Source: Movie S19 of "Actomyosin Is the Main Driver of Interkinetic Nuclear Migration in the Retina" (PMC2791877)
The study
The authors film nuclei moving along the apicobasal axis of progenitor cells in the retinal neuroepithelium of living zebrafish embryos, and perturb microtubules, their motors and MyosinII to test what drives these movements.

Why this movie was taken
It tests how specific a drug treatment is. Both embryos are in 25 mM BDM, a MyosinII inhibitor, added at the start and not removed. Nuclei are labelled with H2B-RFP (shown in grey; the GFP channel does not appear to be shown separately). Labelled cells also express a GFP-tagged myosin regulatory light chain: wild type in the upper panel ("MRLC WT"), constitutively activated T18D S19D in the lower panel ("MRLC DD"). The panels are different embryos. Confocal time-lapse from 32 hours postfertilization, one frame every 2 min, about 7 h; the last printed clocks read about 7 h 10 min (upper) and 7 h 00 min (lower). No scale bar; apical and basal sides are not marked.

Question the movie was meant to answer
How do nuclei behave over time in BDM, and does this differ between the two light chain versions?

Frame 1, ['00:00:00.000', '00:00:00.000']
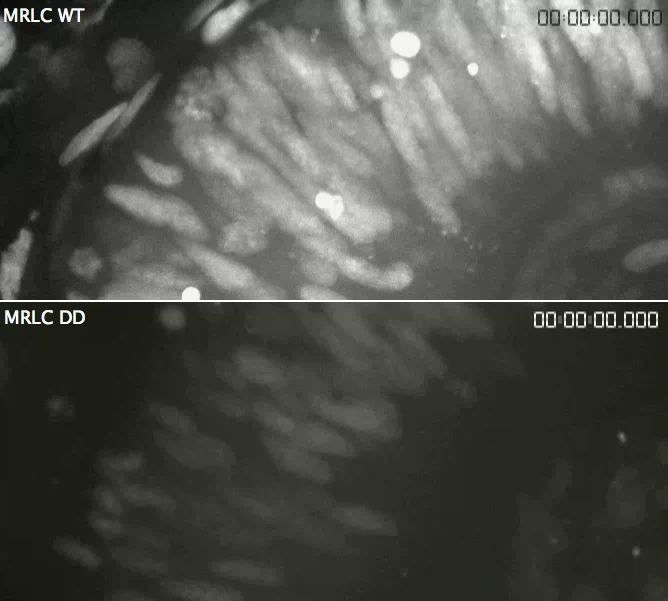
The retinal neuroepithelium is a single layer of progenitors, each stretched from apical to basal surface, with nuclei staggered at different depths. From other work, these nuclei wander during interphase, then move rapidly to the apical surface before mitosis, and the daughter nuclei drift back. Actomyosin contraction is one candidate motor: phosphorylating the regulatory light chain activates MyosinII, and the DD version mimics that state. If BDM stalls nuclei by blocking MyosinII, active light chain might restore movement that the wild-type chain cannot; rescue would argue against general toxicity.

At the start of filming in BDM, both epithelia are still organised. H2B-RFP marks elongated nuclei packed in parallel along the cell axis at many depths. In the wild-type embryo, the curved, sparsely labelled tissue beyond the nuclear ends is probably lens, which would make that side basal and put the apical surface toward the flattened nuclei outside the retina. The DD retina seems similarly oriented, but its dimmer signal reflects expression or imaging, not myosin activity. A few compact, very bright bodies in the wild-type retina are probably condensed chromatin of dying cells, since they are smooth, round and lie within the epithelium; mitotic chromatin is not excluded. One frame cannot yet show whether nuclei move.

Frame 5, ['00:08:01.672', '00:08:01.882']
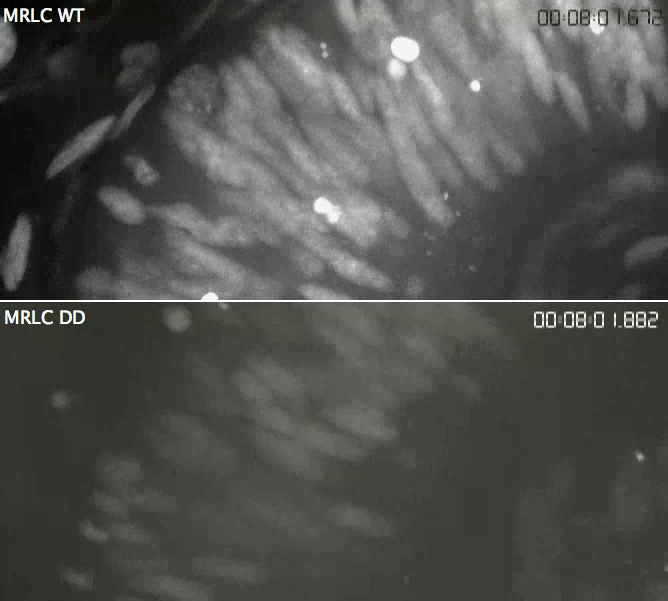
A DD progenitor divides its chromosomes at the apical margin during these first eight minutes in BDM. Its chromatin is a dense, elongated bar at the start, opens into two parallel bars by about 4 min, and by 6-8 min the bars lie roughly one nuclear length apart along the apical surface. That is anaphase in a planar division, so the spindle still works in this cell. It was already in mitosis when filming began, so it does not test migration.

The wild-type retina is active at the same margin. One smooth, crescent-shaped nucleus becomes compact, clumpy and irregular within about four minutes, probably because its chromatin is condensing for mitosis, although early death would also break up its outline. A nearby granular nucleus looks rounder, perhaps in prophase. Beside them, what looked like one long nucleus resolves into two bodies that draw apart, either neighbours moving past each other or a slight focus shift. The very bright bodies stay smooth and in place, which modestly favours dying cells.

Most other nuclei hold their depth in both embryos. That fits reduced contractility but cannot show a block, because interphase nuclei normally move little in this time and few cells migrate before mitosis at once.

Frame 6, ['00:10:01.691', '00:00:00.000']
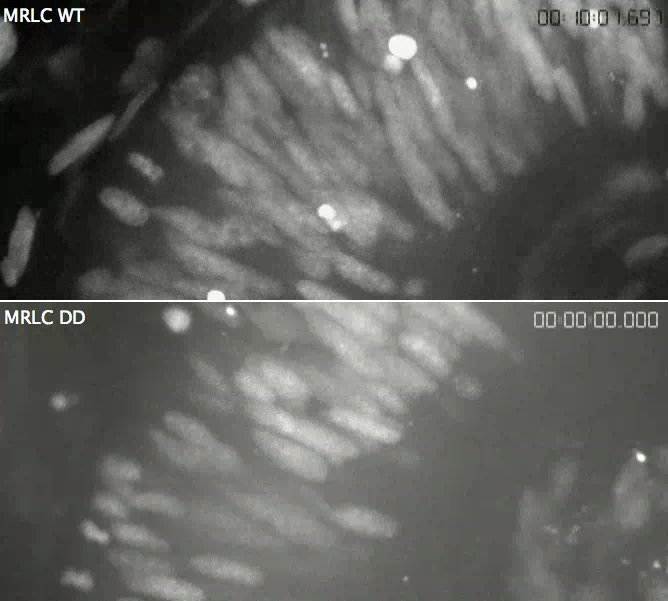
A progenitor in the wild-type retina is probably assembling a spindle at the apical margin. The nucleus that turned clumpy earlier is now a compact, knobbly bar, which favours mitosis over early death and could be a metaphase plate seen edge-on. The bar lies roughly parallel to the neighbouring nuclei, so a spindle would run along the apical surface. The large granular nucleus nearby is losing its smooth round outline, consistent with late prophase or prometaphase. BDM has therefore not stopped mitotic entry here. Most other nuclei hold their depth.

The DD embryo's clock has returned to zero, so a new recording begins. Its nuclei are far brighter but sit almost exactly where they were; the jump reflects new imaging settings, not more H2B-RFP or myosin activity. The two dense chromatin masses at its apical edge are the daughters of the progenitor that has just segregated its chromosomes. They are still condensed and as far apart as before the restart, so the gap between recordings was probably short, though its length is not shown. These cells were at the apical surface before BDM could act fully, so neither migration nor rescue is tested yet.

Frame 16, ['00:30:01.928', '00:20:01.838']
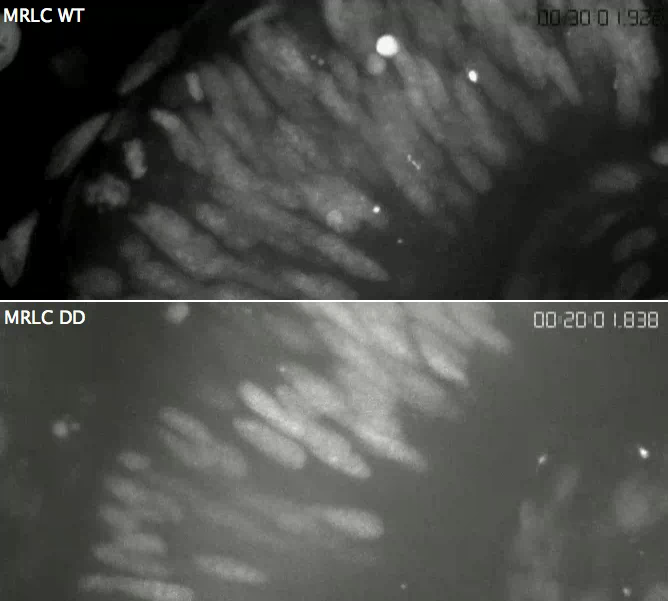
A progenitor in each retina now completes chromosome segregation in BDM, so the drug has not abolished spindle function with either light chain. In the wild-type retina, the large granular nucleus at the apical margin forms a plate by about 18 min and splits into two parallel bars by 22 min. By 30 min they lie farther apart along the apical surface, as in a planar division. In the DD retina, the two daughter masses formed earlier swell and lose their dense edges by about 14-18 min on that clock, then lengthen into smooth nuclei beside the apical row, as daughters leaving mitosis would. Spindle microtubules drive segregation; H2B-RFP cannot show whether MyosinII-dependent cytokinesis follows.

Two wild-type neighbours lag. The bar I called a possible metaphase plate opened into a rosette at 12 min and narrowed again without dividing, so it was either still in prometaphase or a rotating plate. Just below it, a smooth oval nucleus turns clumpy by about 14 min and remains a condensed rosette, already apical when mitosis began. Two very bright bodies fade or leave the plane, as dying-cell debris would.

Deeper nuclei shift modestly in both retinas, by about a tenth of a nuclear length in 10 min after tissue drift is removed. There is no clear apical run, so restored pre-mitotic migration is untested.

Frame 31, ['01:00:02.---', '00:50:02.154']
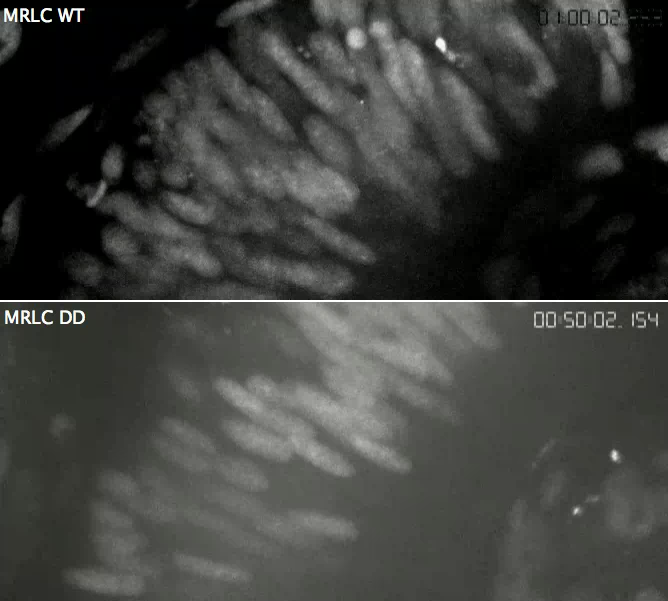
Two mitotic progenitors in the wild-type retina are delayed in BDM, although a neighbour has already segregated its chromosomes. The bar-shaped plate opens into a rosette by 34-36 min and stays compact and knobbly until about 52 min. That favours a rotating metaphase plate held before anaphase. By 58-60 min it is a smoother oval with no visible sister, so it may be slipping out of mitosis, though a sister could lie out of plane. In the adjacent rosette, chromatin gathers into a bright narrow bar on one side by 60 min while dim clumps remain on the other, so this is probably a chromosome ring seen partly edge-on, not a finished plate. Poor rounding without actomyosin tension could disturb the spindle, but general BDM toxicity could too. Farther along the margin, clumped chromatin appears by about 58-60 min, probably another cell condensing.

The segregated daughter chromatin loses its sharp bar shapes by about 44 min, consistent with decondensation; the daughters then blend into crowded apical nuclei and cannot be followed basally.

Most other nuclei keep their relative depths. In both embryos they shift together with the lens, which is tissue drift. What remains, about a tenth of a nuclear length in 10 min, is similar in the two retinas. DD nuclei show no further mitosis or apical run.

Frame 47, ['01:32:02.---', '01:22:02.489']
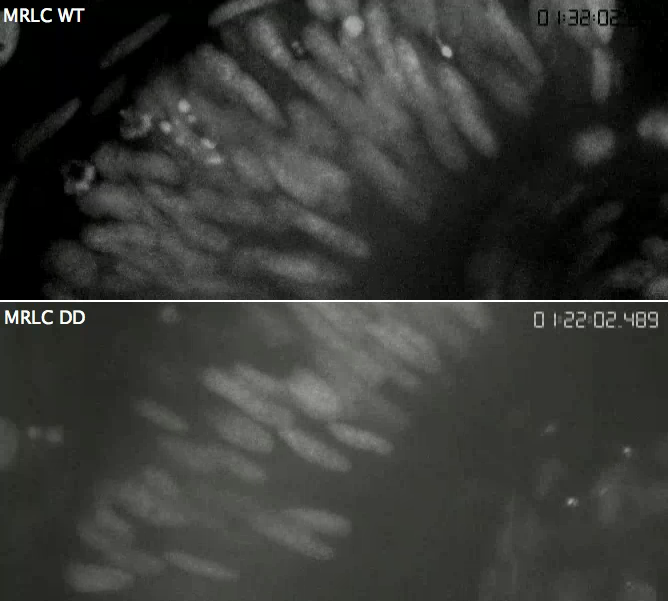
Progenitors in the wild-type retina are now stalling in mitosis at the apical surface, and another is probably dying. The cell whose chromosomes formed a one-sided bar did not enter anaphase: the bar opens into a crescent by 1:02-1:08 and a closed ring by about 1:18 that persists at 1:32. That fits a chromosome ring turning in a cell condensed for nearly 80 min. A second nucleus farther along the margin is clumped by about 1:00-1:04, forms a ring by 1:12-1:16 and has not divided. Failed rounding or spindle positioning without MyosinII could cause this; BDM toxicity remains possible.

Just basal to the second cell, chromatin gathers at the rim of a third nucleus by 1:20-1:22, clumps by 1:26 and scatters as smooth, separate globules by 1:32. That favours apoptotic fragmentation over mitosis away from the apical surface, though disordered prometaphase is not excluded.

Interphase nuclei mostly keep their depths in both embryos. The DD retina shows only small shifts, with no clear apical run or mitosis, so restored pre-mitotic migration is still not seen.

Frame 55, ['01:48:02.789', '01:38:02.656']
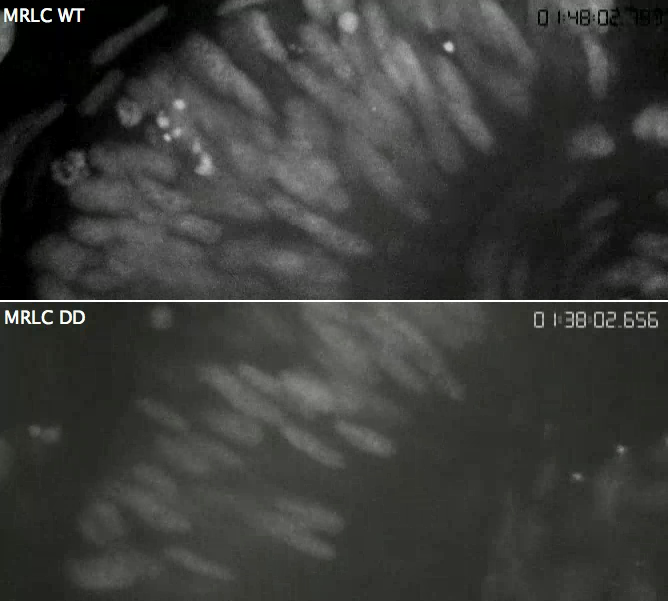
Apoptosis is now the better reading for the wild-type cell just basal to the margin. Its apical chromatin pieces round up into smooth, dense globules rather than gathering into a plate. The basal chromatin forms a crescent around a dark centre at 1:38-1:44, then collapses into a compact wedge by 1:46-1:48. Crescents and globules are typical of chromatin collapse in dying nuclei. The crescent could belong to the same nucleus or to a second dying neighbour; without a membrane label I cannot tell.

The two arrested progenitors remain at the apical surface as lobed rings, with no anaphase. One has now been condensed for more than an hour and a half and the other for about 45 min. The second ring looks softer and more compact by 1:48, perhaps from tilting or early slippage.

Surrounding interphase nuclei largely hold their depth. In the DD retina, one nucleus near the apical edge appears rounder, but its chromatin is not clearly condensed and focus is shifting. No apical run is visible there, so restored pre-mitotic migration is not shown.

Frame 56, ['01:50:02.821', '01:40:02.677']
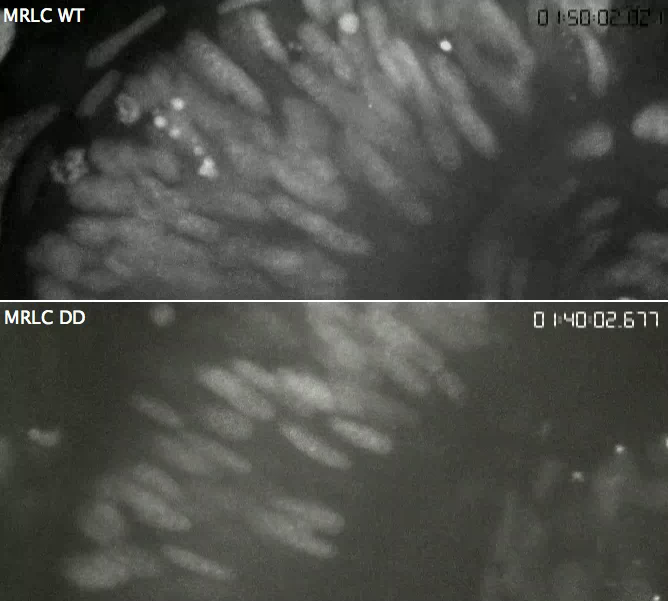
Progenitor nuclei in both retinas hold their positions over these two minutes. The DD nuclei look brighter and crisper, but the space around them brightens too, so this is a change in focus or imaging settings, not more H2B-RFP or a response to active light chain. Their offsets are small and mixed in direction, with no run toward the apical surface. The rounder DD nucleus near the apical edge now looks smooth and evenly filled, which argues against mitotic entry.

In the wild-type retina, both arrested progenitors keep lobed, ring-like chromatin at the apical margin. The second ring still shows separate lobes, so its earlier softening was more likely tilt or focus than mitotic slippage. The dying cell's chromatin remains in smooth globules, strung from near the margin toward the basal clump along the cell axis. That arrangement would suit fragments within one elongated progenitor, though two dying neighbours remain possible. Rescue is still not evident.

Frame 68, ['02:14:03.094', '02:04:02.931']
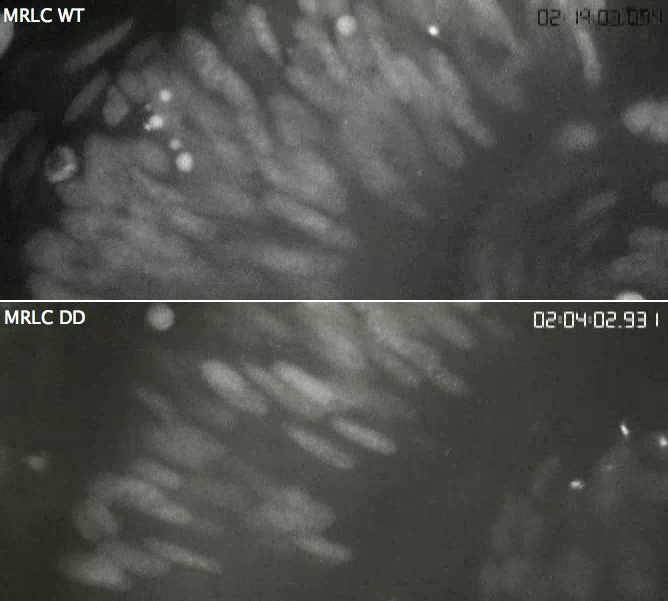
One arrested wild-type progenitor is probably slipping out of mitosis in BDM. Beside the apoptotic fragments, its chromatin is still a lobed ring at about 1:56, closes into an oval by 1:58, then becomes a dimmer, smoother, teardrop-shaped nucleus by 2:14. No separating sister appears, so after about an hour of condensation the nucleus has probably re-formed without segregating its chromosomes, though an out-of-plane division remains possible.

The other arrested progenitor stays condensed at the apical surface. Its separate lobes draw together into a rounder, bright-rimmed ring by 2:14, through a turning chromosome ring, early slippage or the start of death.

Apoptosis advances nearby: the basal clump rounds into a smooth sphere by 1:54, and the apical globules cluster more tightly as chromatin compacts or debris is gathered.

Interphase nuclei largely keep their depths in both embryos. Small shifts are beginning to differ: wild-type nuclei move about 6% of a nuclear length in 10 min relative to the tissue, about half their first-hour value, while DD nuclei move about 8%. Focus drift contributes to the DD figure and there is no clear apical run, so this is at most a hint of partial rescue.

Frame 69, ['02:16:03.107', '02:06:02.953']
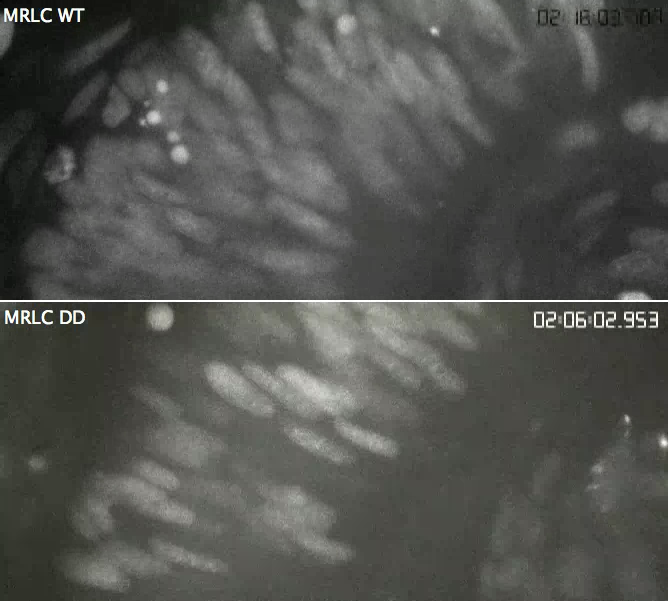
Progenitor nuclei in both retinas essentially hold their depths over these two minutes, so there is still no apical run and no sign that active light chain restores movement. The DD nuclei look brighter and crisper, but their background brightens too and their offsets are small and mixed, which fits a change in focus or imaging rather than a response of the cells.

In the wild-type retina, the remaining arrested progenitor again shows separate chromatin lobes at the apical margin. Its rounding into a bright-rimmed ring was therefore more likely a turn of the chromosome ring or a focus change than early slippage or death; it is still condensed, with no anaphase. The neighbour that probably slipped out of mitosis stays smooth and undivided.

The apoptotic globules shift slightly together, roughly keeping their order. They are probably carried as one group by the surrounding epithelium, though this does not show whether they come from one dying cell or two.

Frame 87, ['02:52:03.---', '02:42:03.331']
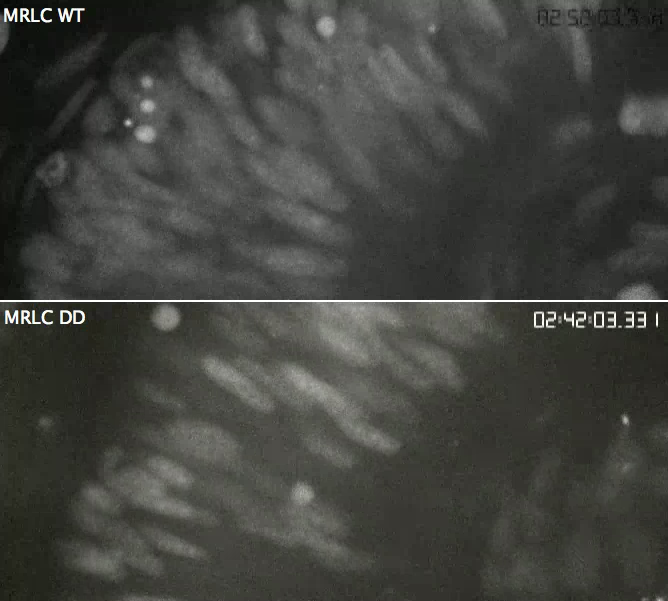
A cell in the DD retina is probably dying. A smooth, compact body emerges among the mid-to-basal nuclei by about 2:16-2:20 on that clock and stands out clearly by 2:42, at nearly constant depth. Apoptotic chromatin fits this better than mitosis away from the apical surface, because no plate or lobes are visible. Focus drift may have revealed it. If it is dying, active light chain does not prevent death in BDM. At the DD apical edge, a small curled strand of dense chromatin is visible from about 2:18 to 2:32 and then blurs, perhaps part of a mitotic or dying cell lying mostly out of plane.

In the wild-type retina, the dying-cell fragments reduce to three main globules, and the most basal moves apically by about a nuclear length, faster than the drifting tissue. Neighbours may be squeezing or gathering the debris; this is not nuclear migration. The arrested progenitor keeps an open chromatin ring at the apical margin, now for more than two and a half hours, without anaphase. The cell that probably slipped stays smooth and undivided.

Interphase nuclei mostly keep their depths. Small shifts are larger in the DD retina, about 9% of a nuclear length in 10 min against 6% in the wild type, and two DD nuclei now nearly abut. None runs apically, so any rescue is limited to small movements.

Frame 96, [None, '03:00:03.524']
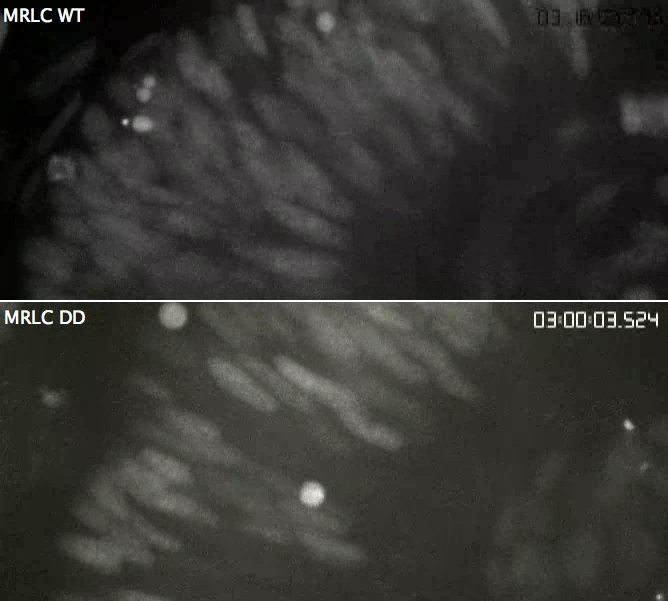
The dying DD cell among the mid-to-basal nuclei is coming more fully into the focal plane. Its chromatin changes from a soft-edged body into a smooth, bright, sharply bounded sphere by 3:00 on that clock, while nearby nuclei do not brighten with it. It becomes slightly wider as it brightens, which fits a sphere entering focus better than further compaction; it remains a compact apoptotic body. It shifts basally by about its own radius, with another round body in the same retina drifting similarly, so it is not active nuclear migration.

In the wild-type retina, the apoptotic globules crowd together: the two apical ones come into contact and the most basal flattens as it moves toward them. Neighbours are probably squeezing or engulfing the debris. The arrested progenitor still has lobed, ring-like chromatin near the apical margin, with no anaphase.

The two abutting DD nuclei now look continuous, the basal one bending where they meet. They are probably deforming or overlapping rather than fusing. Near the apical row, a slender DD nucleus loses its basal half from view while its apical end hardly moves, so it is more likely tilting out of the plane than running apically. Other nuclei largely hold their depths, and no restored apical run is seen.

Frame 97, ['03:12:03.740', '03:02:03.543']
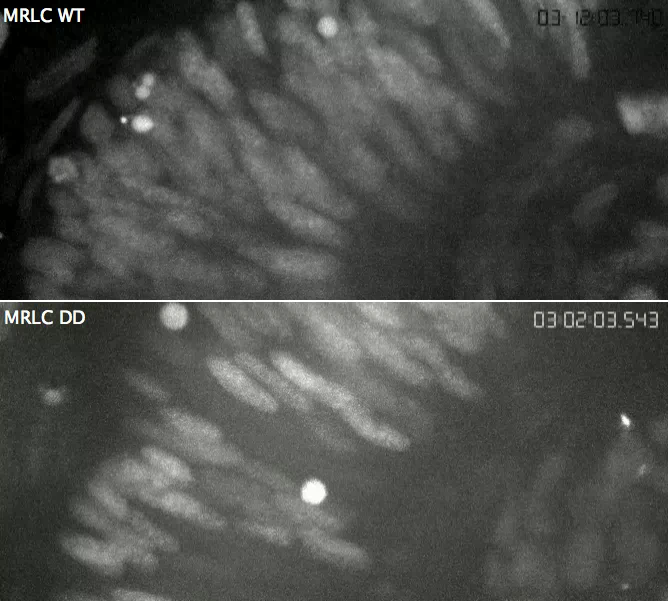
Progenitor nuclei in both retinas essentially hold their depths over these two minutes. H2B-RFP brightens in nuclei and background of both embryos together, so this is a change in imaging or display, not expression or a response to active light chain. The dying DD cell's sphere is now saturated for the same reason; it stays in place and looks slightly wider only because its dim edge is lifted, so neither change says anything about chromatin compaction.

The abutting DD nuclei still form one continuous chain. Its bend looks slightly straighter and its two ends extend a little in opposite directions, partly because dim edges are now visible. That fits two elongated nuclei pressed or overlapping along the cell axis, not a run toward the apical surface.

In the wild-type retina, the arrested progenitor remains condensed at the apical margin without anaphase. The apoptotic globules stay clustered nearby, with no clear sign of clearance.

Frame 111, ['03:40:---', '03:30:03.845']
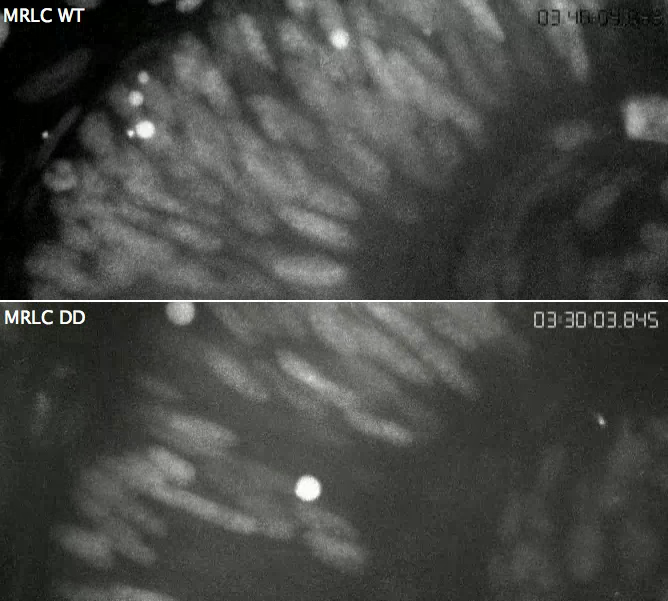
Progenitor nuclei still do not run apically in either retina after another 28 minutes in BDM, but DD nuclei keep shifting in place more than wild-type ones. After tissue drift is removed, DD nuclei move about 10% of a nuclear length in 10 min and wild-type nuclei about 5%, which would fit partial rescue of small movements; focus drift and weaker signal also inflate the DD value. In the DD retina, the abutting pair narrows at the junction and reads as two slender nuclei again, supporting overlap rather than fusion. Deeper in the same retina, two other nuclei gradually line up into one thin, nearly continuous strand. They are probably sliding or stretching along the cell axis, or overlapping as focus drifts; neighbours fade meanwhile, and the movement is too slight for directed migration. The dying cell's sphere stays close to its depth.

In the wild-type retina, the two apical apoptotic globules separate and the basal one rounds up, so their earlier crowding was not steady gathering. A small fragment shifts around the basal globule, suggesting that debris is jostled or held loosely, perhaps inside an engulfing neighbour. The arrested progenitor's compact chromatin becomes a dimmer, softer lobed ring by 3:40, which could mean early slippage or loss of focus; no anaphase appears.

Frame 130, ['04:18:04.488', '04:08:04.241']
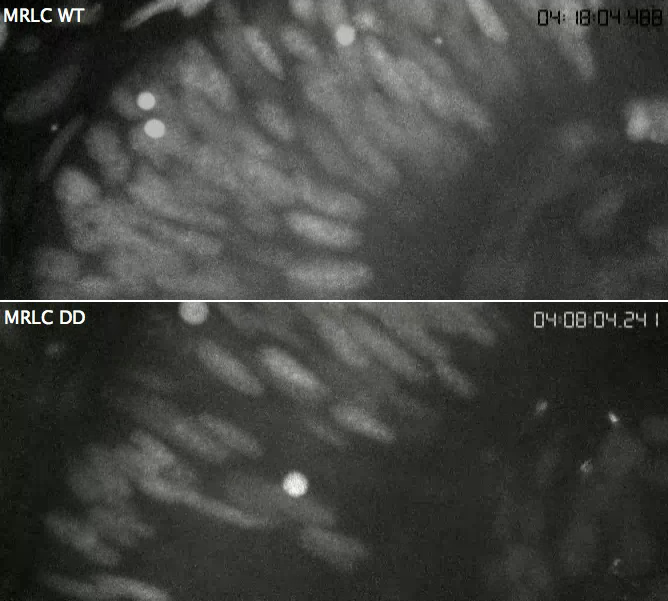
The last arrested wild-type progenitor has probably slipped out of mitosis. Its chromatin stays a lobed ring until about 3:58, then a smooth, evenly filled nucleus occupies the same apical place by 4:04 and persists as a large oval at 4:18. No anaphase or sister appears, so chromatin probably decondensed without segregating after about three and three-quarter hours of arrest, although a focus change could have substituted a neighbour.

Beside it, the dying-cell debris goes from three main globules to two, and the small fragment next to the basal one is lost by about 4:04. Pieces may have merged or been engulfed, or left the plane. Their dimming is an imaging change, since another bright body dims with them.

In the DD retina, the dying cell's sphere fades almost completely around 3:42 and returns by 4:00 a little closer to the apical surface, most simply through focus drift rather than clearance. The abutting nuclei are now clearly separate, confirming they never fused. Neither retina shows an apical run. DD nuclei still shift more in place than wild-type ones, about 8% against 5-6% of a nuclear length in 10 min, though the change of focus adds to the DD figure.

